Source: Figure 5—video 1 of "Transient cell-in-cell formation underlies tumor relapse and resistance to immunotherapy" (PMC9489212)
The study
The authors treat mouse tumours with immunotherapy, or culture tumour cells with tumour-reactive T cells, and examine the surviving tumour cells. They study structures they call cell-in-cell, in which one tumour cell lies inside another, and how T cells interact with them.

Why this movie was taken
It belongs to the experiments comparing T-cell attack on single tumour cells and on cell-in-cell structures. It shows B16 (B16F10) mouse melanoma cells in a cell-in-cell structure with CD8+ T cells carrying a receptor for the melanoma antigen gp100. Single panel, fluorescence, probably one confocal plane over time. The caption gives no colour key. From lines described in the paper, green is probably H2B-GFP (nuclei) and red/orange MyrPalm-tdTomato (membranes). How the T cells are labelled is not stated; the transduced T cells carry a GFP reporter, so they may also appear green. No clock or scale bar is visible in the first and last frames; frame interval and scale are not stated.

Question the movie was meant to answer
What happens over time to the outer and inner tumour cells of a cell-in-cell structure in the presence of tumour-reactive T cells?

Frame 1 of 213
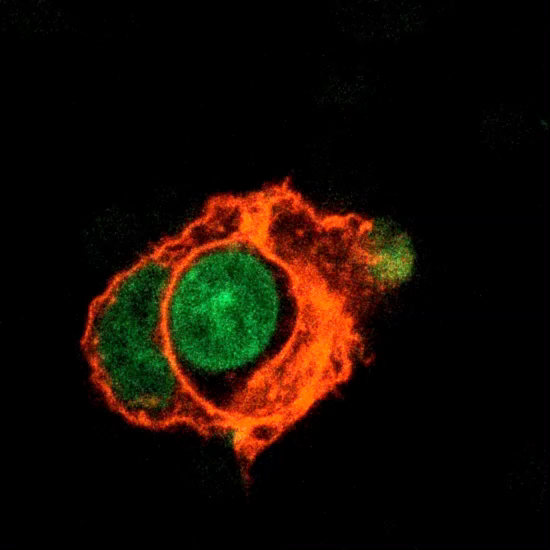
One B16 melanoma cell sits inside another, so a CD8+ T cell arriving from outside can touch only the host. T cells with this receptor normally recognise gp100 peptide on the tumour cell's MHC class I, form a synapse, and release perforin and granzymes that trigger death of the cell they touch. The inner cell is separated from that attack by its own membrane, the host membrane enclosing it and the host cytoplasm. The experiment asks whether killing stops at the host or reaches the cell within.

Probable T cells already surround the host. Several very faint, rounded bodies, about half as wide as the inner nucleus, lie in the field; one rests against the host's flank near its nucleus, another beside the base of its tapered process. Their size and number suggest T cells, but no clear marker identifies them.

Both tumour cells look intact. The inner cell's membrane and the host's enclosing membrane are too close to resolve and form one rounded boundary (probably MyrPalm-tdTomato). Its nucleus, probably marked by H2B-GFP, is large, smooth and not condensed, which argues against apoptosis or mitosis, and it indents the host's nucleus. The host keeps an unbroken, ruffled outline.

A much brighter GFP-positive body touches the host's far edge. Its GFP roughly matches the host nucleus, so a tumour-cell nucleus or fragment is likelier than a T cell.

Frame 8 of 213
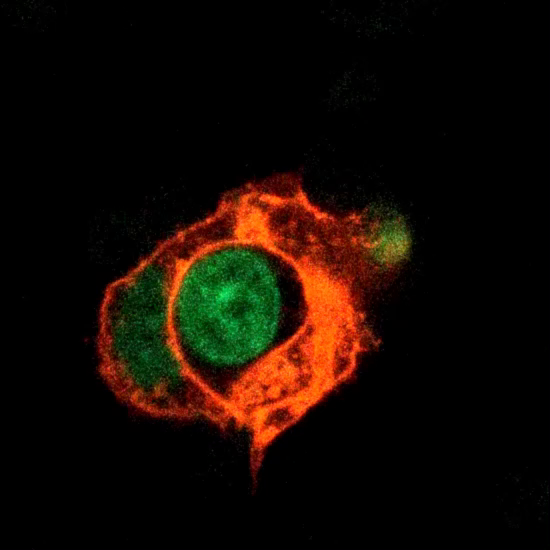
The host is still alive and remodelling its cortex, while the cell inside changes little. The host's ruffled margin beside its own nucleus smooths, pushes out one small rounded bleb that is soon resorbed, then draws inward. The thin process at the opposite pole from the ruffled crest shortens and re-extends. Such reversible changes suggest a working actomyosin cortex. Early perforin injury could also cause blebbing, but a single bleb that disappears is not evidence of a lethal hit.

The inner nucleus stays large, with diffuse H2B-GFP and a clearer dark area that is probably a nucleolus. The host nucleus looks slightly narrower and dimmer, perhaps from a change in focal plane. A membrane line now separates some of the membrane-rich material from the host cortex, so part of that cytoplasm may belong to the inner cell.

The faint, probable T cell stays against the host's nuclear flank, and the one beside the tapered process remains there, becoming patchier. The contacts therefore appear to last, but nothing in the movie reports a synapse or granule release. The bright GFP-positive body also keeps its place at the host's edge.

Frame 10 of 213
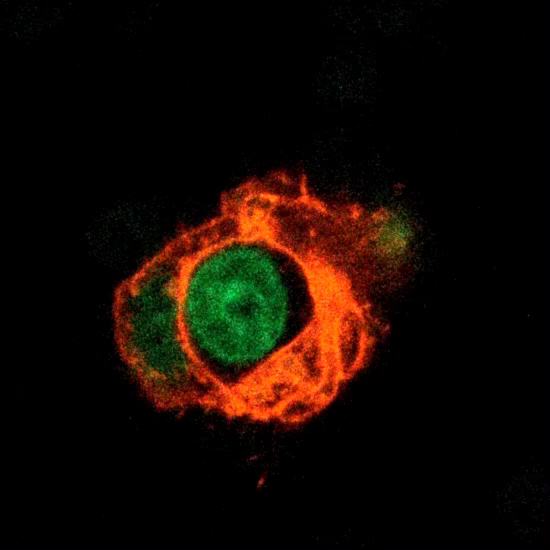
The host lets go at one pole and pulls its body in, so its cortex is still contracting while the inner cell stays intact. The tapered process opposite the ruffled crest thins first, then its broad base is drawn into a rounded edge, leaving small membrane-labelled remnants behind. They look like pieces of a retraction fibre still stuck to the substrate. Unlike the earlier shortening, this one has not yet reversed.

The margin beside the host nucleus also moves inward, and the inner nucleus shifts the same way while the crest barely moves. This fits actomyosin pulling in a released edge, either in ordinary movement or in early rounding of an injured cell. The focal plane probably shifts too, because the host nucleus and the GFP-positive body both become about a quarter to a third smaller in the plane within two frames, so not all of the inward movement need be contraction. The lens-shaped pocket in the opposite flank widens, perhaps a vacuole or a fold between membranes.

The inner nucleus keeps diffuse H2B-GFP and its probable nucleolus. The probable T cell at the host's nuclear flank stays in contact and becomes clearer, so the retraction happens with a T cell attached, although at a different part of the host.

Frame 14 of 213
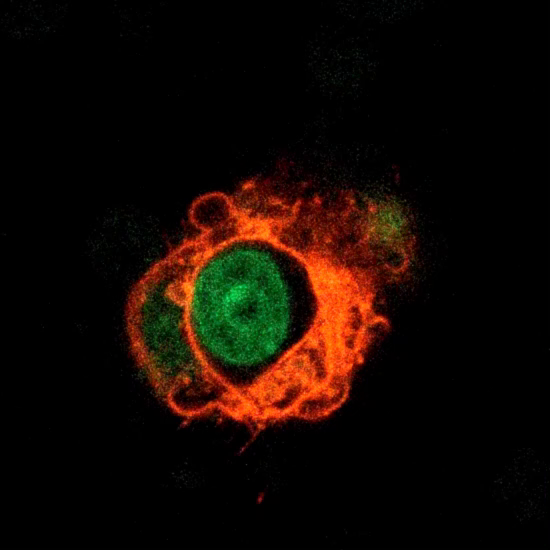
The host has begun blebbing at several sites at once, so its membrane is now coming away from the cortex under contractile pressure. A faint flap rises from the crest and fades, then by the end of the interval a large round bleb appears on the crest's shoulder and another rounded bulge at the margin below the host nucleus. A smaller curved profile forms beside the GFP-positive body. The blebs have a thin membrane rim and a dark interior, as expected if cytosol flows in ahead of organelles. Compared with the single earlier bleb, this makes injury or early death more plausible, but motile melanoma cells also bleb, and the host nucleus, though squeezed narrower, shows no condensed chromatin.

The probable T cell stays against the host's nuclear flank. The shoulder bleb opens on the same stretch of margin but a short distance from that contact, and the other sites are farther away, so the blebs are not centred where the T cell touches. Perforin injury could still act at a distance by raising calcium, which is not reported here.

The flank pocket narrows while its outer membrane curls outward, favouring a surface fold over a vacuole. The inner cell keeps its smooth boundary and diffuse H2B-GFP; the blebbing is confined to the host's outer surface.

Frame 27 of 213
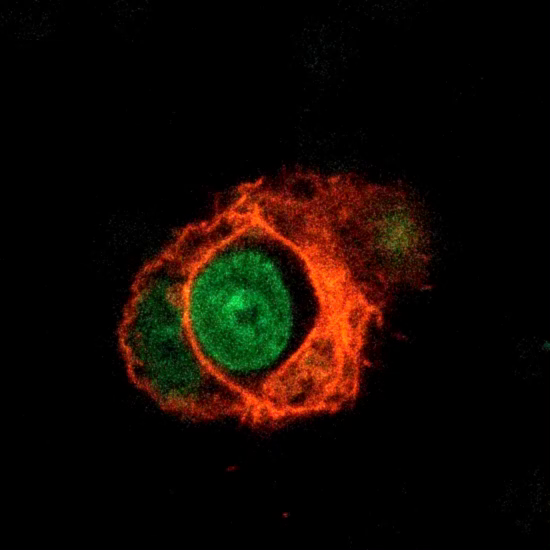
The host recovers from its blebbing, so the balance shifts back toward a living, motile cell and away from early death. The large blebs on the crest's shoulder and below the host nucleus flatten back into the margin within a few frames, probably as actin reassembles beneath the membrane and myosin pulls it in. Smaller ones appear later near the host nucleus and also subside. This cycling weakens my suggestion of injury, though B16F10 cells usually survive single T-cell contacts and transient perforin events (PMC8410835).

The margin beside the host nucleus moves outward and becomes finely scalloped, while that nucleus broadens again without condensing, suggesting less lateral compression or a return of focus. The membrane-rich sheet beside the GFP-positive body spreads, and the trailing strand is lost except for small fragments, completing detachment at that pole.

The boundary around the inner cell becomes pointed beneath the crest, perhaps tugged by the host cortex. It remains unbroken, and the inner nucleus is unchanged. The probable T cell stays against the host's nuclear flank throughout, and another lies over the membrane-rich sheet, so the host recovers while still contacted.

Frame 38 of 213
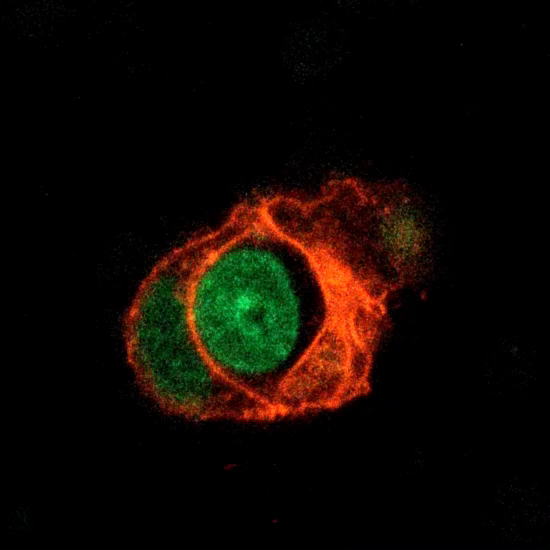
The host keeps reshaping its surface without signs of dying, and the inner cell still appears unharmed. The scalloped margin beside the host nucleus smooths into a taut outline, as expected if cortical actin draws up slack membrane. That nucleus becomes a fuller, better-defined oval with diffuse H2B-GFP, arguing against chromatin condensation, though focus may contribute.

The sheet near the GFP-positive body loses its diffuse membrane signal and gains a scalloped rim around a darker interior, while a rounded, rimmed pocket appears beside the crest. The sheet has probably thickened or lifted, so the focal plane now cuts through cytoplasm instead of grazing membrane; renewed blebbing is also possible. On the adjoining flank, membrane folds close into a loop and a faint bulge rises, then mostly subsides.

The membrane around the inner cell remains continuous and its nucleus uncondensed. Membrane label surrounds the blurred GFP-positive body, which suits a tumour-cell nucleus or fragment better than a T cell. The faint, probable T cells stay beside the nuclear flank and above the sheet, dimming as a distant one in the field dims less, so contact appears to continue but no killing follows.

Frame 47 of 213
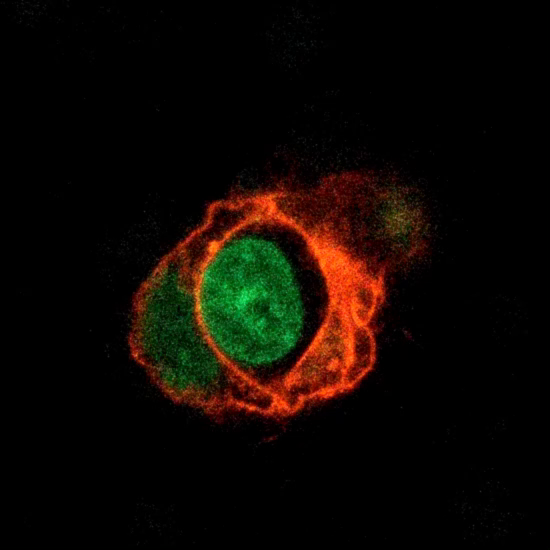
The host goes through another round of blebbing and recovery, so its cortex can still detach, reattach and contract. A round, thin-rimmed bleb with a dark interior swells from the crest's shoulder, lasts several frames, then sinks into a broad, angular bulge. A smaller one below the host nucleus appears as the first persists and is gone by the end. Retraction probably reflects actin and myosin rebuilding beneath the membrane, and repeated reversal favours a living host over one committed to apoptosis.

On the opposite flank, folds open into two membrane-rimmed compartments, either blebs beside each other or folds enclosing fluid. The sheet near the GFP-positive body loses its scalloped rim and becomes diffuse, probably by leaving the focal plane, so it says little about injury.

The host nucleus becomes more irregular, but neither nucleus condenses. The pointed boundary of the inner cell beneath the crest rounds off without breaking, as expected if local cortical pull relaxed. The faint, probable T cell remains beside the host's nuclear flank, so this round of blebbing and recovery also takes place with a contact in place; whether it is a functional synapse is not reported.

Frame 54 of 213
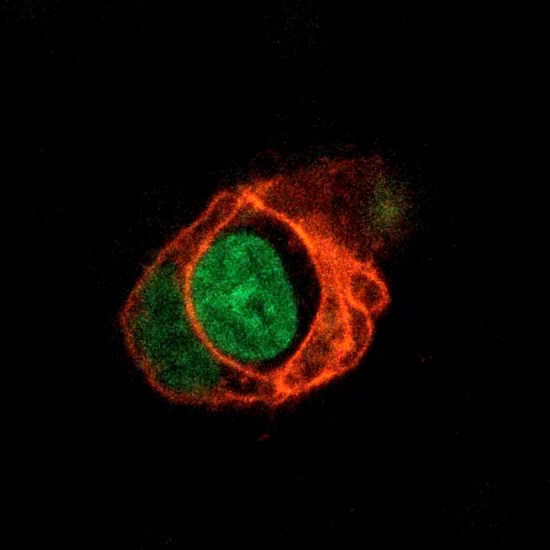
The host pushes out and starts to recover another bleb, showing the asymmetry of a working cortex: fast, pressure-driven swelling followed by slower retraction. On the flank opposite its nucleus, the two compartments first flatten. A round bleb with a thin rim and dark interior then appears at the upper one within about two frames, and over the next three it shrinks, turns angular and gains membrane signal inside. Probably cytosol inflates detached membrane, then actin reassembles under it, myosin crumples it inward and vesicles follow. In other cells expansion takes about 10-30 s and retraction 1-2 min (PMC4632591). This favours the upper compartment being a bleb site over a passive fold; the lower one persists and remains ambiguous.

Meanwhile the bulge beside the crest is drawn into a narrow, smooth band and the margin around the host nucleus tightens, so contraction is not limited to the bleb.

The inner cell's boundary stays unbroken, and neither nucleus condenses. The faint, probable T cell is still against the nuclear flank, on the other side of the host from this bleb, so local injury at the contact is an unlikely trigger.

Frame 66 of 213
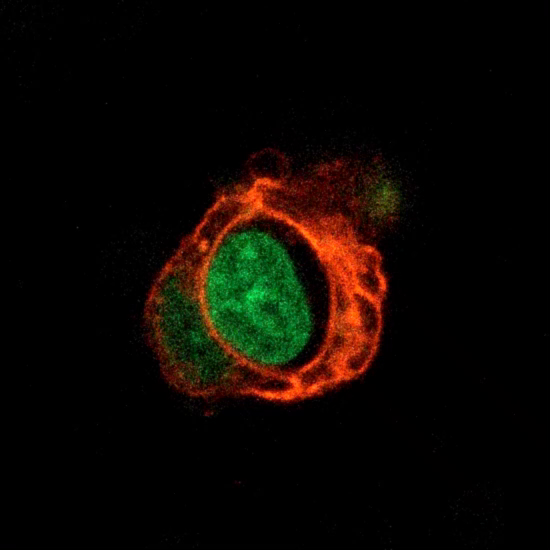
The host contracts on the side holding its nucleus, making the cell more compact without rupturing. That margin first stretches into a sharp corner, as if a small adhesion or retraction fibre resisted the pull. The corner then disappears and the margin draws in, which fits release under actomyosin tension, although no fibre is resolved. The host nucleus moves inward with it, becoming narrower and dimmer; compression and a focus change could both contribute, and no bright chromatin clumps form.

Beyond the crest, a faint, thin-rimmed bleb becomes clearer late in the interval and remains, perhaps inflated by the contraction. The recovering flank bleb stays crumpled among membrane folds rather than re-expanding. A small membrane-labelled vesicle appears in the host cytoplasm near the inner cell; endocytic origin is possible, but its formation is not seen.

The inner cell's boundary loses some corners and becomes a smoother oval, while its nucleus stays diffuse. The faint, probable T cell keeps its place against the contracting nuclear flank, but the margin gives way at a corner away from it, so detachment from the substrate explains the retraction better than a T-cell hit.

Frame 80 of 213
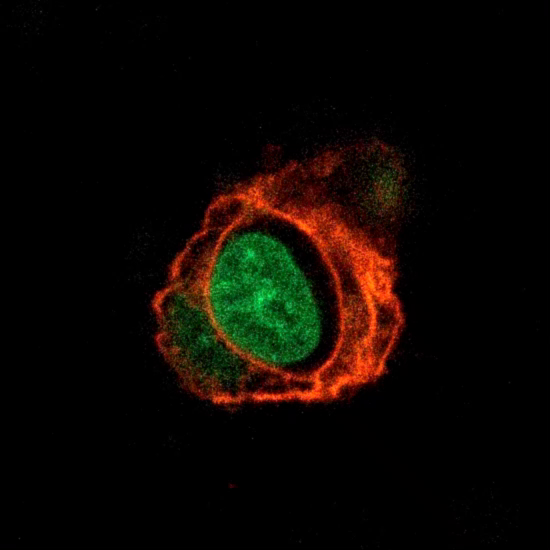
The host keeps cycling through small blebs around its rim, so its cortex is still failing locally and being repaired. One bleb below the host nucleus swells and is resorbed within a few frames; another then rises beside that nucleus and sinks into a scalloped, indented margin. The bleb beyond the crest shrinks to a faint remnant. This turnover fits actin rebuilding under bare membrane and myosin pulling it in, and argues against progressive lethal swelling.

On the opposite flank, the upper bleb site bulges again, then crumples into dense membrane. A membrane line inside the lower compartment becomes clearer; it may be a fold or the border between host and inner-cell cytoplasm. The sheet near the GFP-positive body spreads and regains a rim around a darker interior.

The inner boundary remains unbroken and neither nucleus condenses. The dark crescent beside the inner nucleus could be membrane-poor cytoplasm or vacuolar fluid, so its own plasma membrane is less certain than I implied. The faint, probable T cell is still against the nuclear flank, so the host tolerates a long contact without dying.

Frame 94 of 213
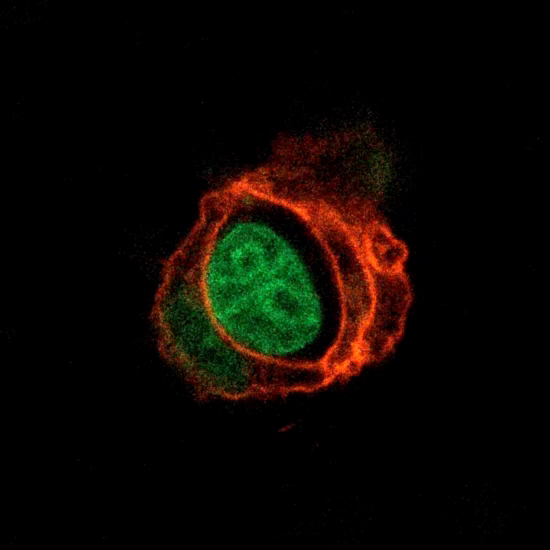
The host repeats its bleb cycle at the same flank site, pointing to a locally weak cortex or membrane attachment that keeps being repaired. A round, hollow bleb swells there within a few frames, crumples as membrane signal enters it, flattens into the margin, then rounds up again. A second bleb rises below the host nucleus, is drawn into a small dense tip and is gone by the end. Actin reassembly and myosin contraction probably drive both retractions, and the margin there ends smoother.

Membrane-rich cytoplasm on that flank clears enough to show a continuous second line, running from the crest around the inner boundary. It could be the border of the inner cell, or of another enclosing layer, with the blebbing compartments outside it. This favours a cell border over my suggested fold.

The inner nucleus shows several dark, probably nucleolar areas ringed by chromatin, without apoptotic condensation. At the very end a faint, thin process reaches from the nuclear flank across the probable T cell resting there. The main bleb site is on the opposite flank, so it does not mark that contact.

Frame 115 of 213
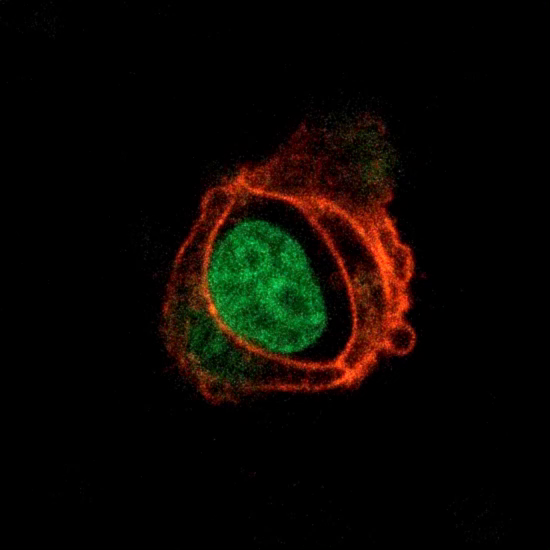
The host's bleb cycle continues, but the active site now moves along the flank, so weak cortex is no longer confined to one spot. The crumpled bleb re-inflates into a round, hollow one, then collapses into the margin. Later a second swells slightly farther along and flattens, and a smaller one forms beyond it. Each retraction probably reflects renewed actin and myosin beneath the membrane.

Meanwhile the lower outer compartment empties and narrows until its rim lies in folds against the second membrane line. Its fluid probably drains into neighbouring host cytoplasm, although movement out of the focal plane is possible. The line's persistence supports a real border, without showing which cell owns it.

On the nuclear flank the host extends a thin membrane process across the faint, probable T cell. It persists for about ten frames, becomes a short branched tuft that still meets that cell, and then withdraws. A filopodium, a retraction fibre or a tether pulled by the T cell would all look like this. The margin then moves inward as the host nucleus becomes smaller in the plane, probably through contraction or tilting. The dark crescent beside the inner nucleus widens modestly, but its boundary holds and chromatin stays uncondensed, so close contact has not brought death.

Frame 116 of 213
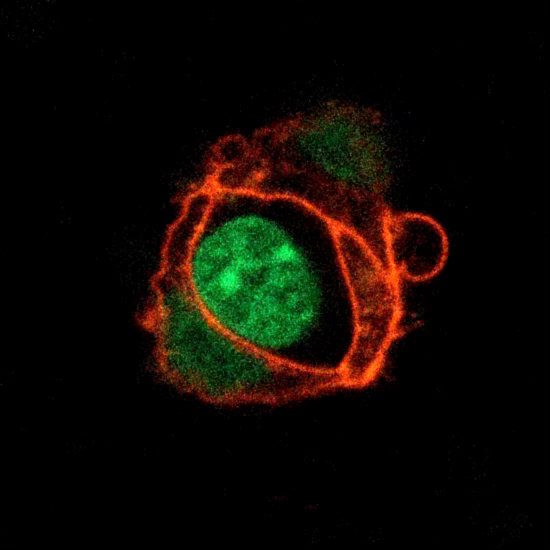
The host is still blebbing and both tumour cells still look alive, but nearly every structure changes in this single step, so the focus was probably reset, with or without skipped time; speeds cannot be read across it. Both markers brighten by about a third and two previously small nuclear profiles expand, as a new plane would give.

On the flank opposite the host nucleus, the folded margin is now a tight line carrying one large, hollow bleb, while the smaller bleb farther along has gone. This fits slack membrane being reused as cortical attachment fails again. Small rounded blebs also sit near the crest.

The second membrane line now meets the inner boundary at a sharp junction, enclosing a lens of membrane-rich cytoplasm and strengthening the case for a separate compartment, though its owner is unclear.

The inner nucleus shows two bright H2B-GFP foci, probably mouse chromocentres in a different plane; its smooth outline argues against apoptosis. The host nucleus looks broader. The GFP-positive body, clearer and larger within membrane-labelled cytoplasm, now looks like a tumour-cell nucleus. The faint, probable T cell is still beside the host's nuclear flank, so its contact spans the jump.

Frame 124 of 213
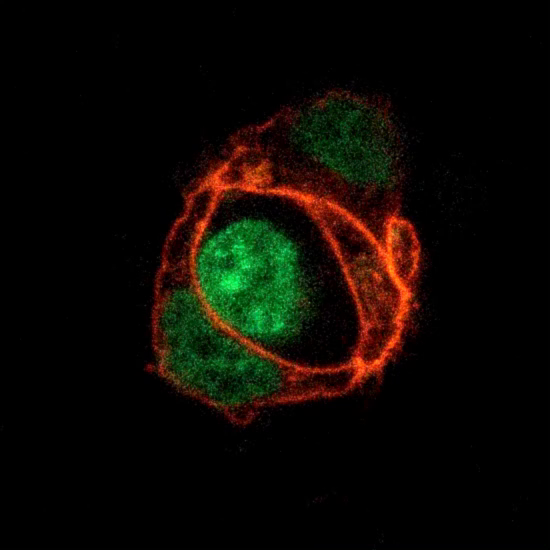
The host retracts its large flank bleb while new ones form elsewhere, so its cortex still repairs itself and the cell looks alive. The hollow bleb holds at first, shrinks steadily over the next few frames, then settles as a narrow pocket that gains membrane signal, as expected if actin and myosin rebuild beneath it and vesicles enter. A small bleb beside it comes and goes within about four frames. Another then pushes out below the host nucleus and persists.

The inner nucleus shrinks in the plane by nearly a fifth, its edge facing the dark crescent blurs, and more bright chromatin foci appear. Meanwhile the host nucleus and the GFP-positive body become larger and more textured. These opposite changes suggest a focal shift or a slow rotation rather than shrinkage by apoptosis, although early condensation should be watched for. The body's nucleus-like size and texture further favour a tumour-cell nucleus, from a binucleate host or a neighbour.

A second faint, probable T cell comes into view close beside the GFP-positive body, near the flank that carries the bleb pocket, either arriving or entering the focal plane. The one on the nuclear flank dims but remains. The inner boundary holds, and neither contact is followed by visible damage.

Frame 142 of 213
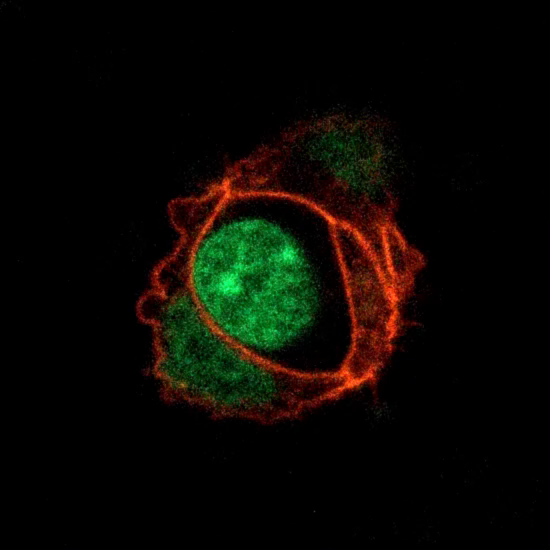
The host's cortex is still failing and being repaired, and its weak sites spread to the nuclear side while both tumour cells still look alive. On the opposite flank, a large hollow bleb bursts out beside the narrow pocket, turns angular within about three frames, then merges with it into a flattened, membrane-rich point. This fits fast pressure-driven swelling followed by actomyosin retraction. The bleb below the host nucleus is resorbed. A small bleb then grows on the crest's shoulder, and by the end several rounded ones line that margin.

At the pole opposite the crest, a thin membrane strand carrying a bead appears, lasts several frames and shortens to a stub, like a retraction fibre or tether. A small, faintly GFP-positive body then sits at its tip; a T-cell or tumour-cell fragment is possible.

The inner nucleus regains its larger area, sharp edge and two bright foci, while the GFP-positive body shrinks and dims. That reciprocal reversal supports a focal shift or rotation and argues against the early condensation I flagged. The inner boundary bends but stays closed.

The probable T cell near the GFP-positive body touches that flank early in the interval, then fades and separates. The large bleb bursts out nearby, but that site already blebbed before, so the contact need not have caused it.

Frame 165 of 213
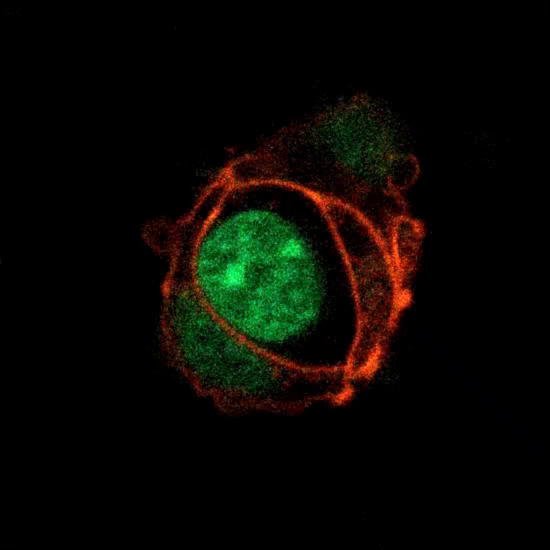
The host's bleb cycle quickens and moves from site to site along the flank opposite its nucleus, so pressure keeps finding new weak cortex while older sites are repaired. A large hollow bleb erupts there, and within about four frames it has shrunk to a crumpled pocket as another swells nearer the GFP-positive body. That second one turns angular while smaller blebs open below it and at the adjacent pole. Both then collapse into dense membrane knots, as expected if actin and myosin gather up surplus membrane. A faint bleb appears beside the GFP-positive body by the end.

On the nuclear side, the row of blebs flattens early. One bleb then rises on the crest's shoulder and a large hollow one beside the host nucleus, and both are retracted in turn. The host nucleus ends smaller and dimmer in the plane, without condensed chromatin, so compression or focus is likelier than apoptosis.

The inner cell's boundary and two chromatin foci hold steady beneath this activity, suggesting that it is mechanically sheltered. Blebbing this vigorous could accompany sublethal injury, but the faint, probable T cells drop below detection partway through, and so does the one far from the host, so whether they leave, fade or go out of focus cannot be told.

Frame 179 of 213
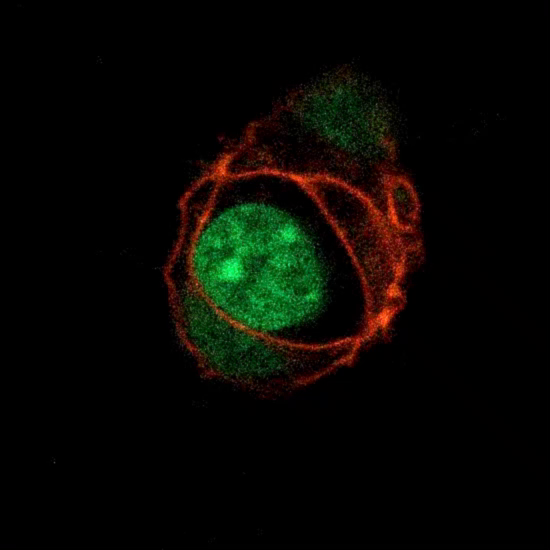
The host goes on blebbing and recovering, with weak sites now scattered around its rim, while both tumour cells still look alive. A small bleb forms below the host nucleus and is resorbed within about three frames. Two more open on the opposite flank and quickly become dense membrane knots. A larger hollow bleb then swells beside the crest, turns angular and flattens into a taut margin. The quick swelling and crumpled retraction again fit actin and myosin rebuilding beneath detached membrane. The bleb beside the GFP-positive body also disappears, but a rimmed compartment on that flank persists.

The protruding knot near the lower pole is drawn in and the host margin there tightens. The inner boundary bows toward the opposite flank, narrowing the adjoining wedge of membrane-rich cytoplasm; host contraction could be reshaping this soft boundary, though slight rotation is possible.

The boundary stays closed, and the inner nucleus keeps its size and chromatin foci. The host nucleus is dim but uncondensed. The faint, probable T cells are no longer detectable, so an attack in this interval can be neither seen nor excluded.

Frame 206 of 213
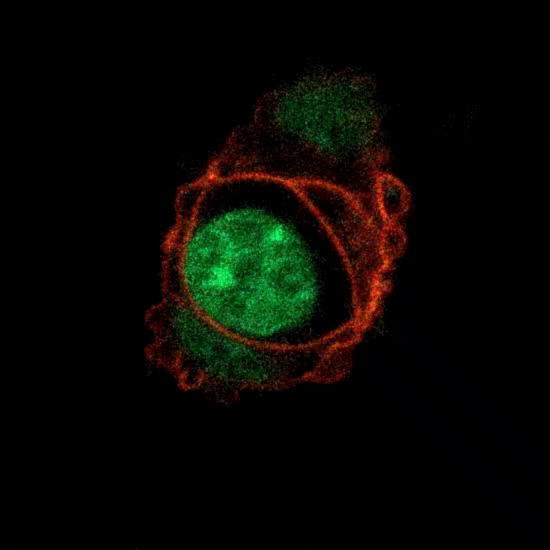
The host is blebbing at more sites around its rim, yet each large bleb is still retracted, so its cortex remains able to repair itself. On the nuclear side, a small bleb comes and goes near the crest, then a larger hollow one appears and within about four frames has crumpled to a small knob. Another swells at the pole opposite the crest and by the end is a flattened, membrane-filled patch, consistent with actomyosin retraction gathering surplus membrane.

The rimmed compartment on the opposite flank balloons, narrows and rounds up again, so it behaves as a recurrent bleb site. By the end, several small blebs crowd the margin beside the host nucleus. An earlier row there was temporary, so this one does not yet signal decline, though sublethal stress is possible.

The inner cell keeps its closed boundary, nuclear size and chromatin foci despite this activity. The host nucleus looks narrower but not condensed. The earlier probable T cells remain below detection, so these blebs cannot be matched to a contact.

